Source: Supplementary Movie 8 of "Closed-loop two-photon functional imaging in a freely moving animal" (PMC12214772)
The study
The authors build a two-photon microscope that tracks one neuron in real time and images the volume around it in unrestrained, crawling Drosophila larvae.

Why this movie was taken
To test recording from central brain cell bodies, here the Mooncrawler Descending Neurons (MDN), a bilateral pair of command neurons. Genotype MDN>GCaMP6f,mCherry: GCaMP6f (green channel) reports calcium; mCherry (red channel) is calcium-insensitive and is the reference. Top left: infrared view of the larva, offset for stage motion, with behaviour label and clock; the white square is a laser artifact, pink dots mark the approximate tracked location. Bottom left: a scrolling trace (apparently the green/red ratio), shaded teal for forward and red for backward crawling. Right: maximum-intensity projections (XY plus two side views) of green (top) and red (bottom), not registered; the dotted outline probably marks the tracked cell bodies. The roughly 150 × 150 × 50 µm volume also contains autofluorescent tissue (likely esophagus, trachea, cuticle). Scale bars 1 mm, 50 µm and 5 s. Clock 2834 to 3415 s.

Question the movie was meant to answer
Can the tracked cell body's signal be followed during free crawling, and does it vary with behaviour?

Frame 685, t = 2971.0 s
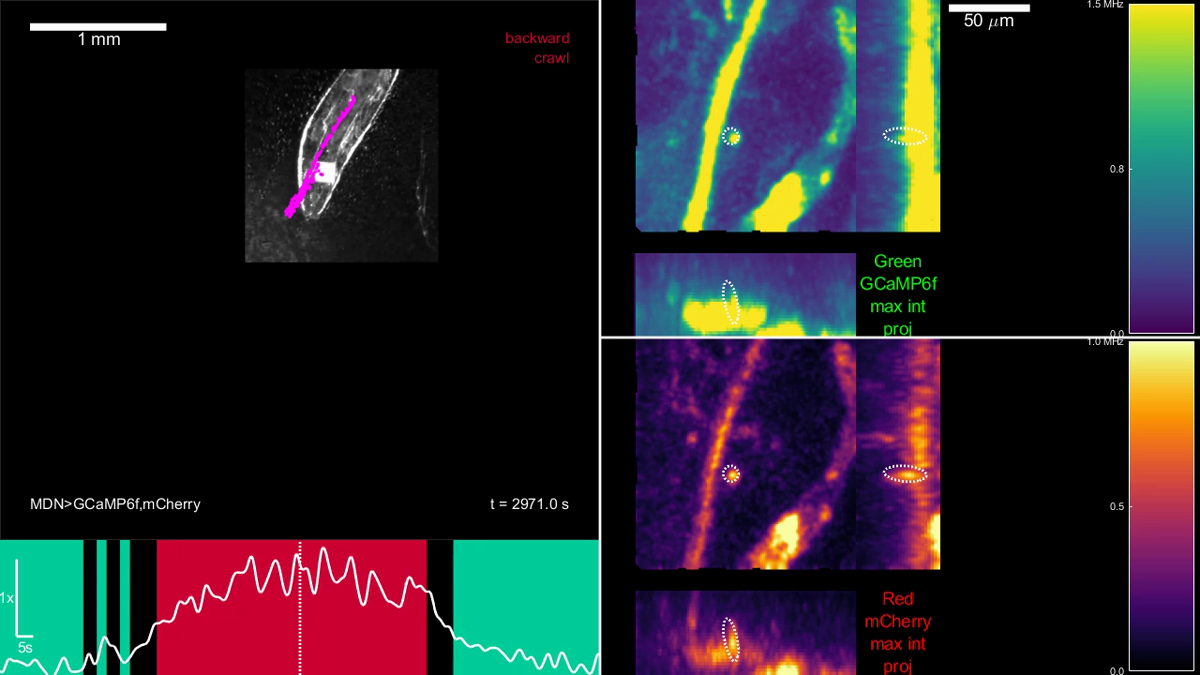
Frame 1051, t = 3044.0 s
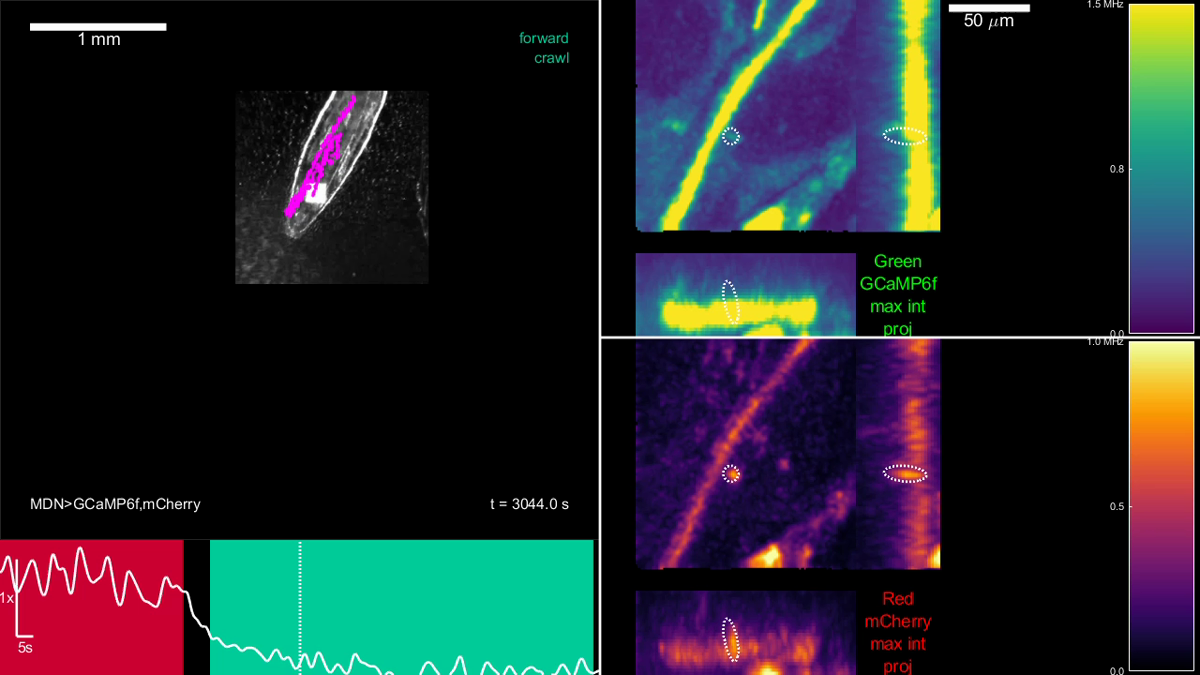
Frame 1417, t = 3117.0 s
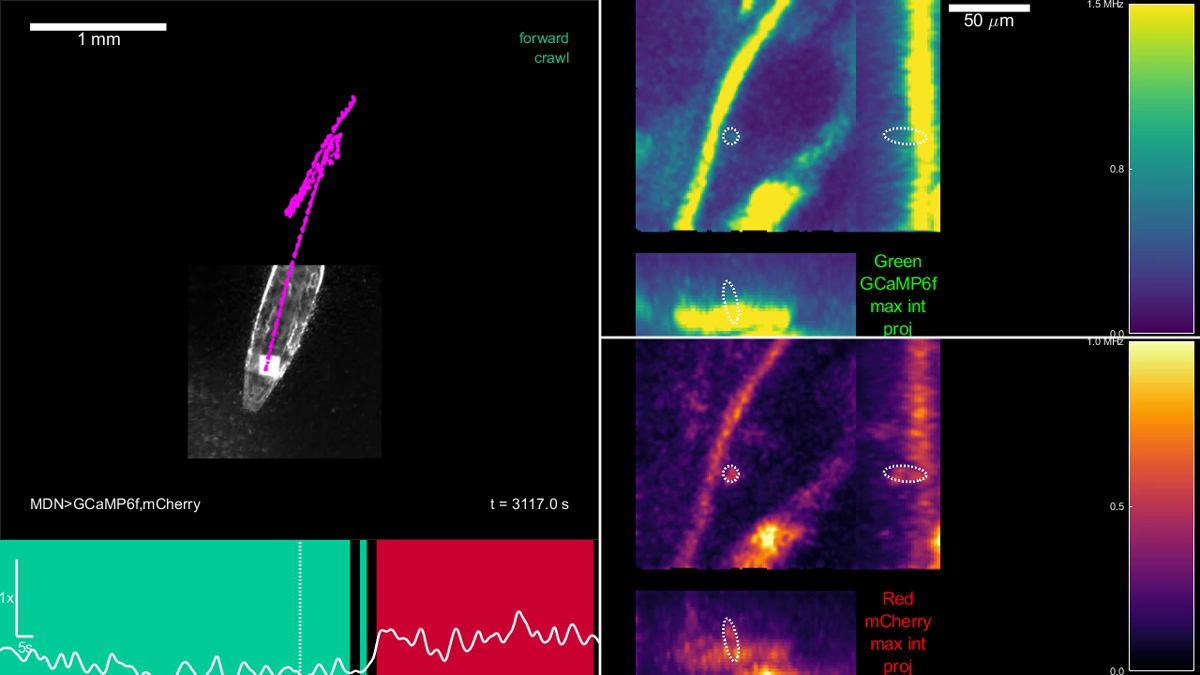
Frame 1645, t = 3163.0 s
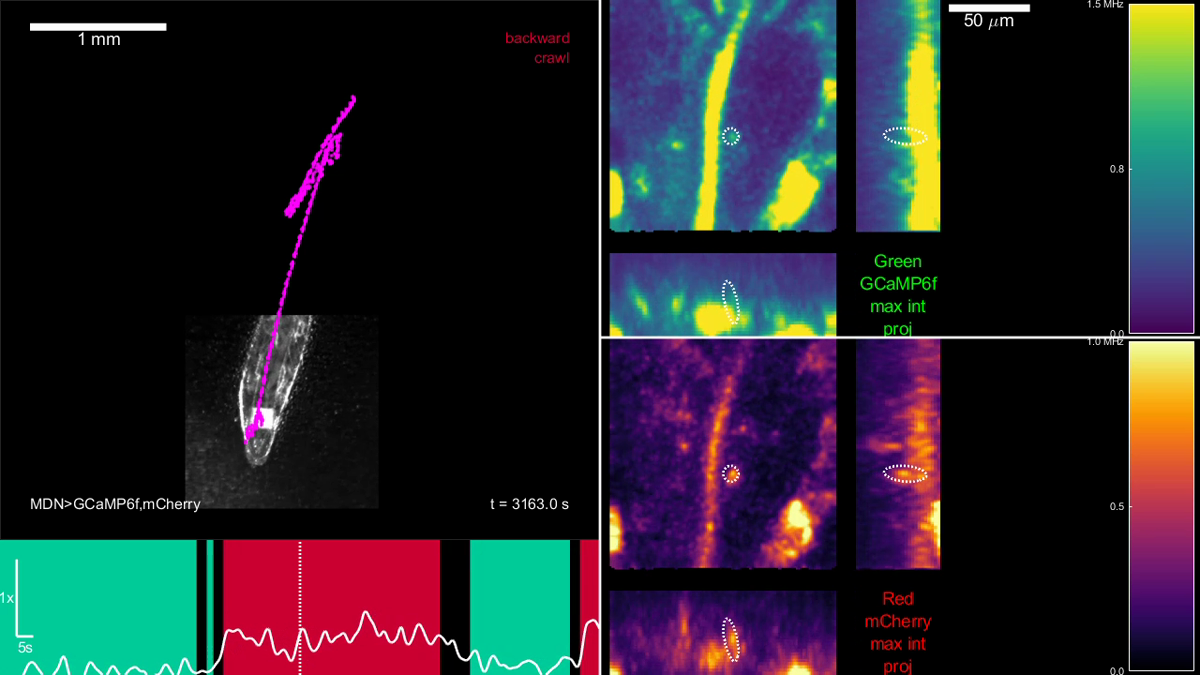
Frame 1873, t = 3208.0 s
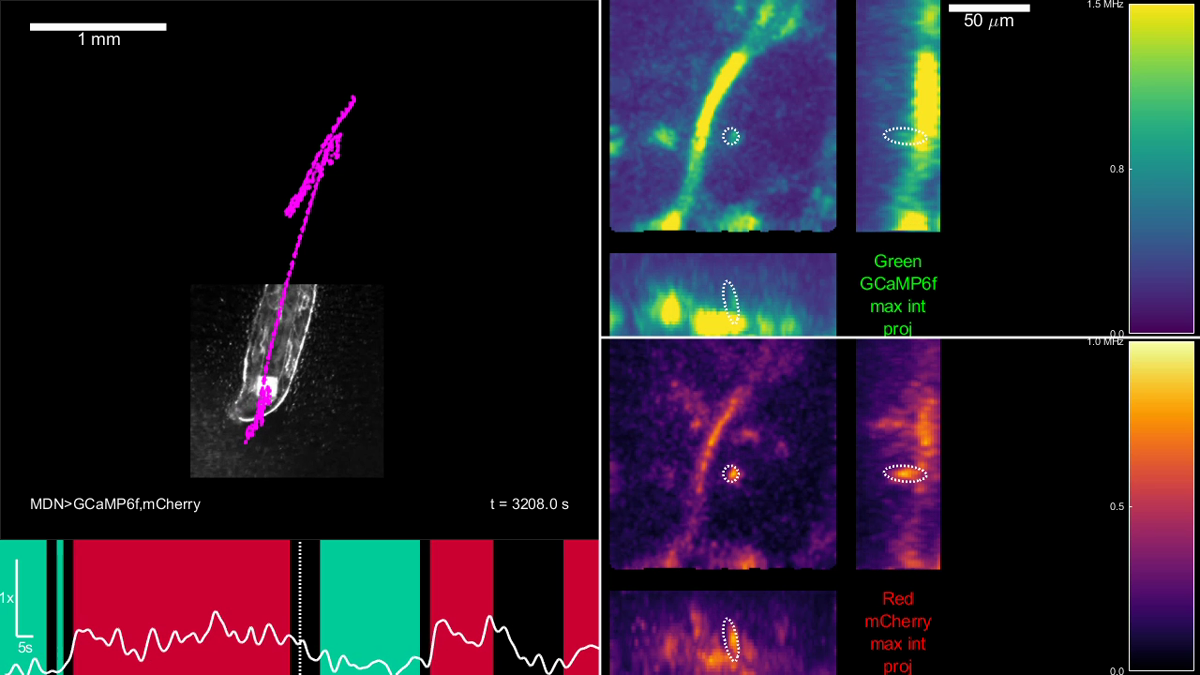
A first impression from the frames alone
MDN response and backward travel both run down across repeated reversals, with mCherry unchanged. Seen: ratio peaks run about 1.6x, 0.8x, 0.75x, 0.6x, 0.4x and 0.6x over successive reversals. The retreat falls from about 0.65 mm to roughly 0.4 mm, then to almost none. The backward step interval lengthens from about 7 s to 9 s within the first bout, and to about 10 s or more in the second. mCherry keeps its average, so bleaching or loss of the cell is an unlikely cause. Inference: MDN or its inputs may adapt while the animal still enters a backward state. The last peak rises again and later peaks fall within the size of motion swings reported for a GFP larva, so the trend is real for the first two or three bouts and weaker afterward. Fatigue, heating or a change of substrate could give the same result.

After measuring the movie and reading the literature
Later reversals show weaker command-neuron calcium signal
In one crawling fly larva the backward-crawl command neuron glowed strongly in the first retreat and more weakly in the next five, but this is mainly one step rather than a steady run-down, only 3 of 7 comparable larvae in the paper look similar, and its cause is untested.

Two limits come first. The test that would separate adaptation from weaker drive, evoked reversals at set spacing with varied rest, cannot be run on these films. And the stride-level test that could be run came out negative: within bout 1 (10 strides) and bout 2 (6 strides) the ratio does not predict stride interval (p=0.36 and 0.32).

Mooncrawler neurons command a larva to crawl backward. Here, in one larva, 5 of 5 later backward bouts are weaker than the first. Bout means are 2.06, 1.39, 1.45, 1.28, 1.23 and 1.31 times forward crawling. Movie 9 shows the same in the cell's green brightness, 0.99 falling to 0.65-0.73 MHz, while red stays near 0.45-0.53 MHz and the forward ratio returns to 1.07-1.16. Bleaching or losing the cell is therefore a poor explanation.

It is not shown to be a steady run-down. Order against peak reaches p=0.04 with all six bouts, but p=0.19 without the first; bouts 2 and 3 are equal and the last rises. Late peaks also overlap the swings of the one GFP larva opened (up to 1.43), although late means exceed its bout means.

Net retreat falls from 0.54 to 0.26 mm, then 0.02-0.05 mm. From bout 1 to bout 2, bouts shorten and strides slow, from about 7 s to 8-14 s, at similar step size. The later loss is not specific to backward crawling: forward speed peaks at 28 um/s just before bout 2, then fades, and after 3245 s the larva makes almost no headway in any state although strokes continue. Signal and travel also part: bout 3 matches bout 2 in ratio with almost no retreat. Coupled run-down is not supported.

In Fig. 5a, read by eye, 3 of 7 larvae with several episodes start high or decline (this one, iii, vi); i, ii and vii do not, and iv is mixed. No claim beyond this larva is made.

Best guess, about 55% and inferred: reversals differ in strength and the strongest came first. Against it, duration predicts the ratio only loosely (p=0.21) and early-bout means also trend down (p=0.11). Adaptation stays at about 20%; a whole-animal or substrate change is the likelier reason for the late stall.

The paper plots this decline (trace viii) without discussing it; supplementary figures cover other experiments. The nearest separate paper, PMC10303936, reports MDN elevated at repeated reversals in five larvae. Only the bout-by-bout numbers are left as new, so interest is low.

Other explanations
1. Adaptation or run-down of MDN or its inputs, about 20%. For: largest response first, order against peak p=0.04, 3 of 7 larvae. Against: no provable slope after bout 1, last bout rises, larvae i, ii, vii. Deciding test (evoked reversals at set spacing, with rest) cannot be run here.
2. Whole-animal or substrate change (stall, slipping, heating, drying): about 20% for the ratio fall, about 70% for the late loss of travel. For: forward travel fails too, strokes return to the start point, more bright specks around the body late (by eye). Against for the ratio: the drop follows the fastest forward crawl. Temperature and traction unmeasured.
3. Optical artefact or green bleaching, about 5% as sole cause. Against: steady red, steady background beside the cell (0.12-0.14 MHz), forward ratio returns to 1.07-1.16, the fall is visible in green itself. Not excluded for bouts 4-6: GFP swings reach 1.43, and the authors say a GFP control cannot exclude scattered autofluorescence in general.

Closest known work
PMC12214772 (source, opened): same trace plotted in Fig. 5a viii; left over is only the bout-by-bout, stride and distance numbers.
PMC10303936 (opened; nearest separate paper): same neuron and ratio in crawling larvae (GCaMP7f), MDN high through repeated reversals, changing before transitions, 'without modulation' in backward crawling, five larvae. Differs: no decline across bouts mentioned in the passage; its figures could not be viewed.
PMC6097840 (opened): MDN drives, and is more active in, backward crawling. No repeated-bout time course in the passages read.
PMC10586805 (opened): behaviour, including reversals, habituates to repeated vibration; no neural recording in the passages read.
PMC13001486 (opened, nothing relevant in the matches).
PMC10409504 (abstract only): larvae set crawl frequency mostly by time between waves.

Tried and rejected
Stride-by-stride test of ratio against interval came out negative within bouts. White laser square too patchy to track; stage-offset box used. Intervals in bouts 3-6 not interpretable (0-2 each). Side views of Movie 8 rejected because the autofluorescent band hides the cell; Movie 9 XY used. Fig. 5a could only be read by eye (figures not in the sandbox). The trace is clipped below about 0.9, slightly raising forward means.

